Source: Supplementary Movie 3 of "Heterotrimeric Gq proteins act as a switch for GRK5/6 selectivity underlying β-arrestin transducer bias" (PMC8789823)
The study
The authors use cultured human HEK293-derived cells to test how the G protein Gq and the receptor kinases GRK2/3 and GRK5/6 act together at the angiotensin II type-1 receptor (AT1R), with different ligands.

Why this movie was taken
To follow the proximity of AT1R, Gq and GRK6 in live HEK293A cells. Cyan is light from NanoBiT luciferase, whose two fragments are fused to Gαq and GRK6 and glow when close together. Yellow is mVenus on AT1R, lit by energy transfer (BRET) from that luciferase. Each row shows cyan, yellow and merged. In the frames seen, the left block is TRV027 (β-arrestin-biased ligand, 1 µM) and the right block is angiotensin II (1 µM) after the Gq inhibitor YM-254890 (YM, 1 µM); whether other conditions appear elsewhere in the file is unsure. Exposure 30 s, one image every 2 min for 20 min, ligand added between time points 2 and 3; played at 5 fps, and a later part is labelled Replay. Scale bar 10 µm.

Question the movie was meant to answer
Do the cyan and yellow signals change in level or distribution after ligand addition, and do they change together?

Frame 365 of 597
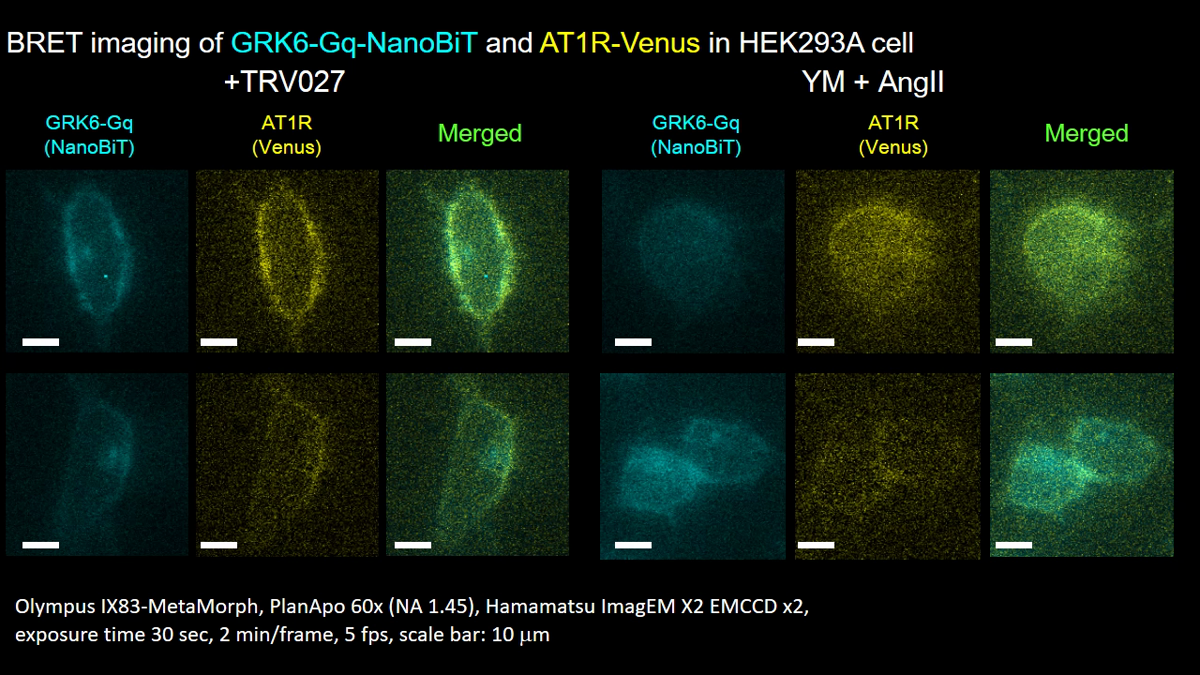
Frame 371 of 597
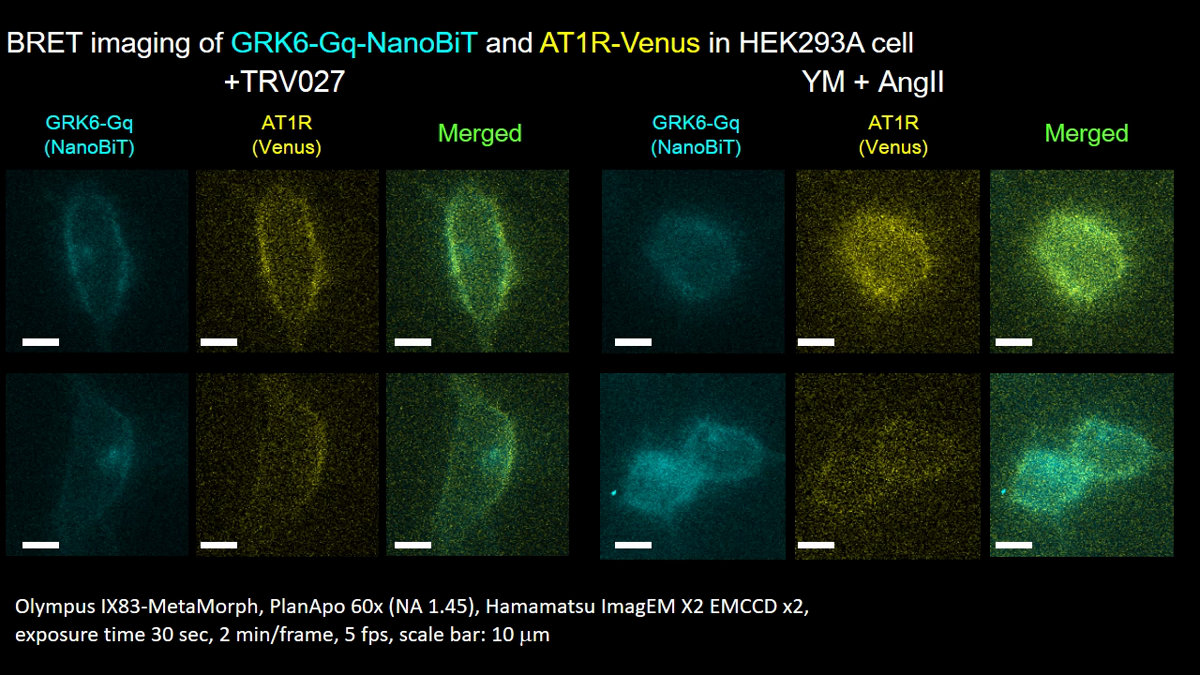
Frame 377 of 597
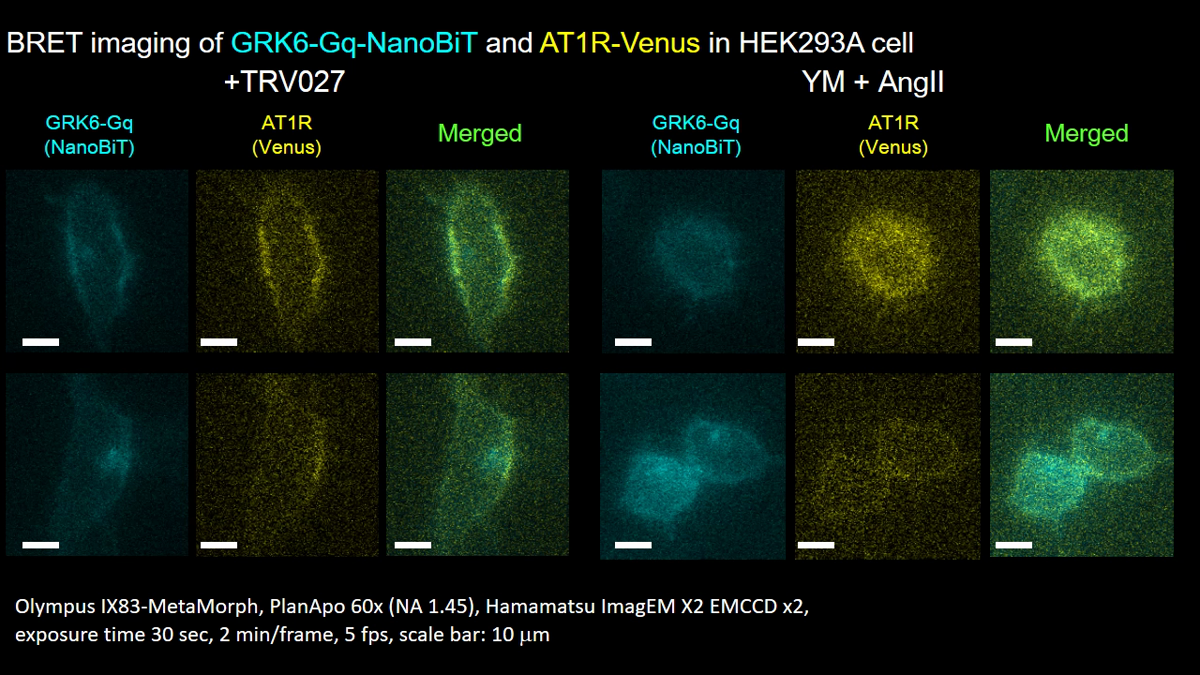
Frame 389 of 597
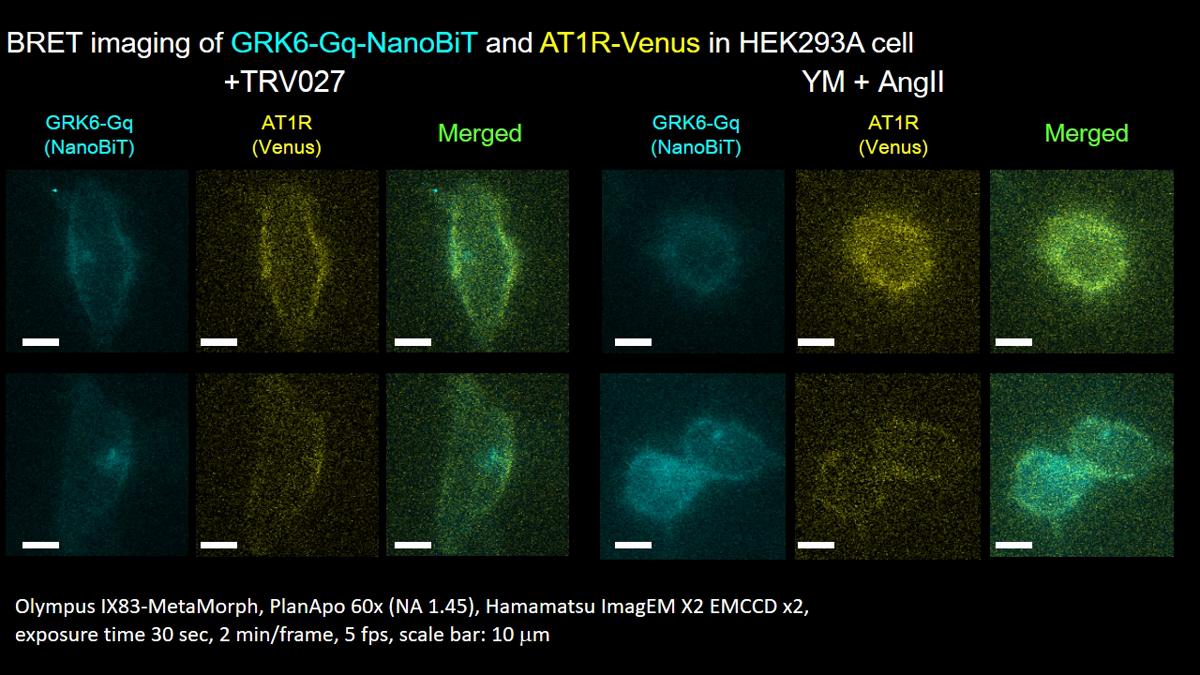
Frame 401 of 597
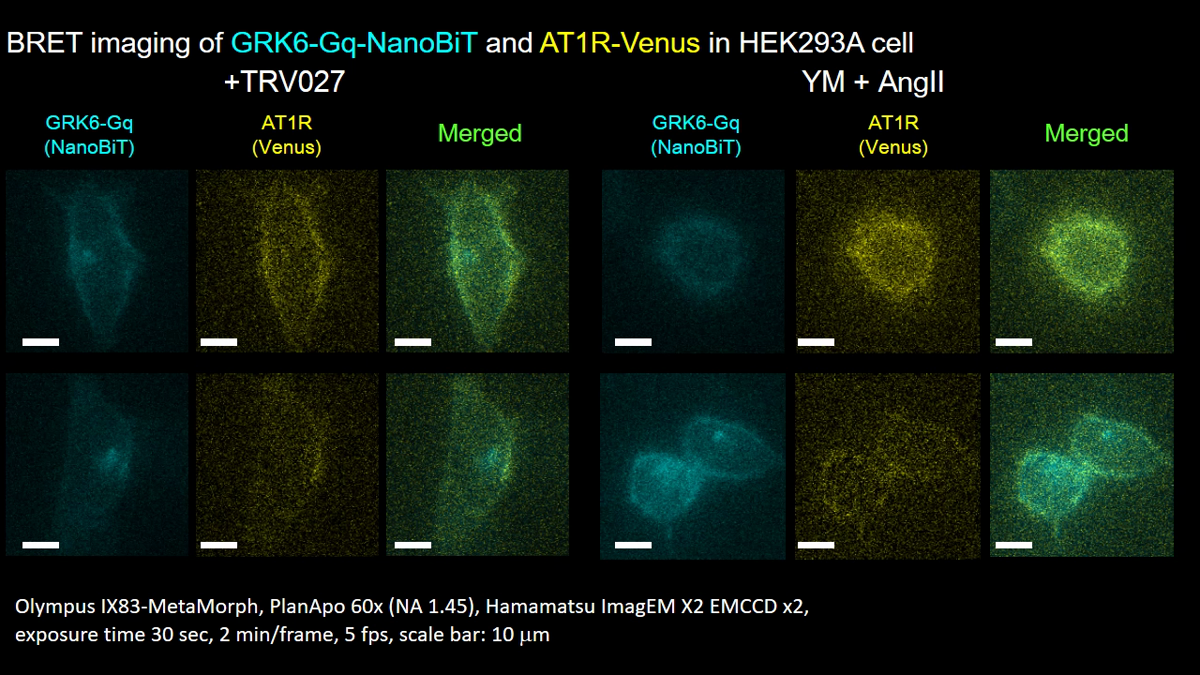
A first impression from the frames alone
AT1R-Venus rises relative to GRK6–Gq NanoBiT when AngII binds with Gq locked inactive. The frames and the measurements in the notes show the pair's Venus rising about 15% while NanoBiT falls about 8% in the first post-ligand exposure. The ratio then stays about 40% above baseline to the end, and the upper cell ends 15–20% up. Vehicle ratios drifted about 5%, and AngII alone gave no lasting ratio rise. YM is known to hold Gαq GDP-bound, so nucleotide exchange seems unnecessary for AT1R to approach GRK6 and Gq. It is inference that blocked Gq keeps or gathers the receptor and GRK6 together. Only three cells are shown, and Venus in the pair is faint enough for background and bleed-through to matter.

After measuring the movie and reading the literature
Receptor glow rises in one Gq-blocked pair
In one of two filmed fields where Gq was blocked before angiotensin II, a touching pair of cells showed receptor glow rising clearly against the GRK6–Gq glow, but the other cell was hardly beyond drift and the paper's plot of many cells shows almost no average change.

Cyan light here marks GRK6 close to Gaq; yellow marks AT1R close enough to take energy from that pair. The first reader saw yellow rise against cyan when angiotensin II was added after the Gq blocker YM.

What could not be tested comes first. The movie has no YM-without-hormone arm, no Venus-free field and no raw intensities, so it cannot show that the hormone is needed, how large the net energy transfer is, or why it changes. And the paper's own larger sample speaks against a general rise: in 17-21 cells the YM+AngII ratio averages about 1.03, and the text calls it unchanged.

In the pixels, the rise is clear in 1 of 2 YM fields, the touching pair. The first exposure after ligand starts at frame 365. The pair's background-subtracted ratio is 1.28 there and 1.33-1.41 afterwards. A slope that ignores constant background gives 1.29 (1.12-1.49), then 1.33; a region fixed in time gives 1.21, then 1.28. None of the six vehicle, AngII or TRV027 fields reaches this by those measures. The upper YM cell is weaker: its slope ends at 1.16, above vehicle at 1.06-1.08, but with a fixed region it is 1.12 against 1.11 in one vehicle field, and at T3 a TRV027 field (1.12) exceeds it (1.07). Its integrated ratio is 0.98 at T3.

Background handling matters. With none subtracted, one AngII field rises to 1.24, more than the pair's 1.20, so 'AngII alone gave no lasting rise' is not a robust statement. Focus is not excluded either; sharpness changes little in the pair at T3, but outlines do become clearer.

The likeliest reading is that the pair is a true but unusually strong responder. It is the pair printed in Fig. 6h, and its raw index, 1.13-1.14, lies at the tip of the published distribution. The biology proposed, receptor and GRK6 held together when Gq is inactive, is already the paper's, from two-component assays and its model. Gathering as against reorientation is untested. At the Gq-coupled H1 receptor a Gq inhibitor leaves GRK5/6 signals unaltered, so no wider rule follows.

What remains is a small technical lead: whether the authors' ratio ranking of AngII and YM+AngII survives background subtraction in the original images. One field of two carries it.

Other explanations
1. Selection and cell spread inflate the size (75%, compatible with the above). The pair is the field printed in Fig. 6h and looks the same as one in Supp. Fig. 17g. My raw index for it is 1.13-1.14 (display units), at the tip of the published YM violin (about 1.13).
2. Focus or shape change at ligand addition (25% as main cause for the pair). For: both YM fields change shape or sharpen after ligand, and the pair's outlines look clearer from T3. Against: at T3 the pair's sharpness is only 1.05-1.06; the upper cell's is 0.92-0.95 while slope is 1.09; late slope-sharpness correlation over 8 fields is 0.40, weak but not zero. No z-data, so not excluded.
3. Bleed-through or background (15% as sole cause for the pair). Constant bleed cannot make a rise; it dilutes one. But the rise shrinks from 1.28 to 1.20 without background subtraction, and the left cell's starting slope (about 0.13) is close to a Venus-poor cell's 0.07-0.12 in the AngII panel (equal gain assumed), so net fold is undefined.
4. Drift: vehicle 1.04-1.11 late by fixed ROI. Sufficient for most of the upper cell; too slow and small for the pair.

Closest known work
Nearest: PMC8789823 (source, opened): same cells, same readout, plotted as near-unchanged, with the mechanism shown by two-component assays. What is left as new: only that one displayed pair is an upper-tail responder, and that the AngII-versus-YM ranking depends on background treatment.
PMC8953162 (opened): Gq-coupled H1R; histamine lowers H1R-GRK5/6 BRET and FR900359 does not alter it; opposite Gq dependence, two-component.
PMC11220067 (opened): Gq inhibitor lowers arrestin recruitment at GRK2/3-regulated M5R; cites the source for AT1R.
PMC4682109 (opened): FR blocks Gq/11 BRET responses, not FFA4-arrestin; no GRK assay in passages read.
PMC12386296 (opened): AT1R phosphorylation by GRKs; no three-part proximity in passages read.

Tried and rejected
My first draft said 2 of 2 YM fields rise and 6 of 6 others do not; withdrawn after a check and a re-reading of checks. Replay as a repeat: same images. Raw whole-cell ratio alone: AngII field 1 rises as much. Edge/interior split in AngII field 1: noisy interior (1.1-1.5), not used. Sharpness as full cause: does not fit T3, not excluded. Clipping: at most about 3% of Venus-panel pixels. Movie 1: a different assay.

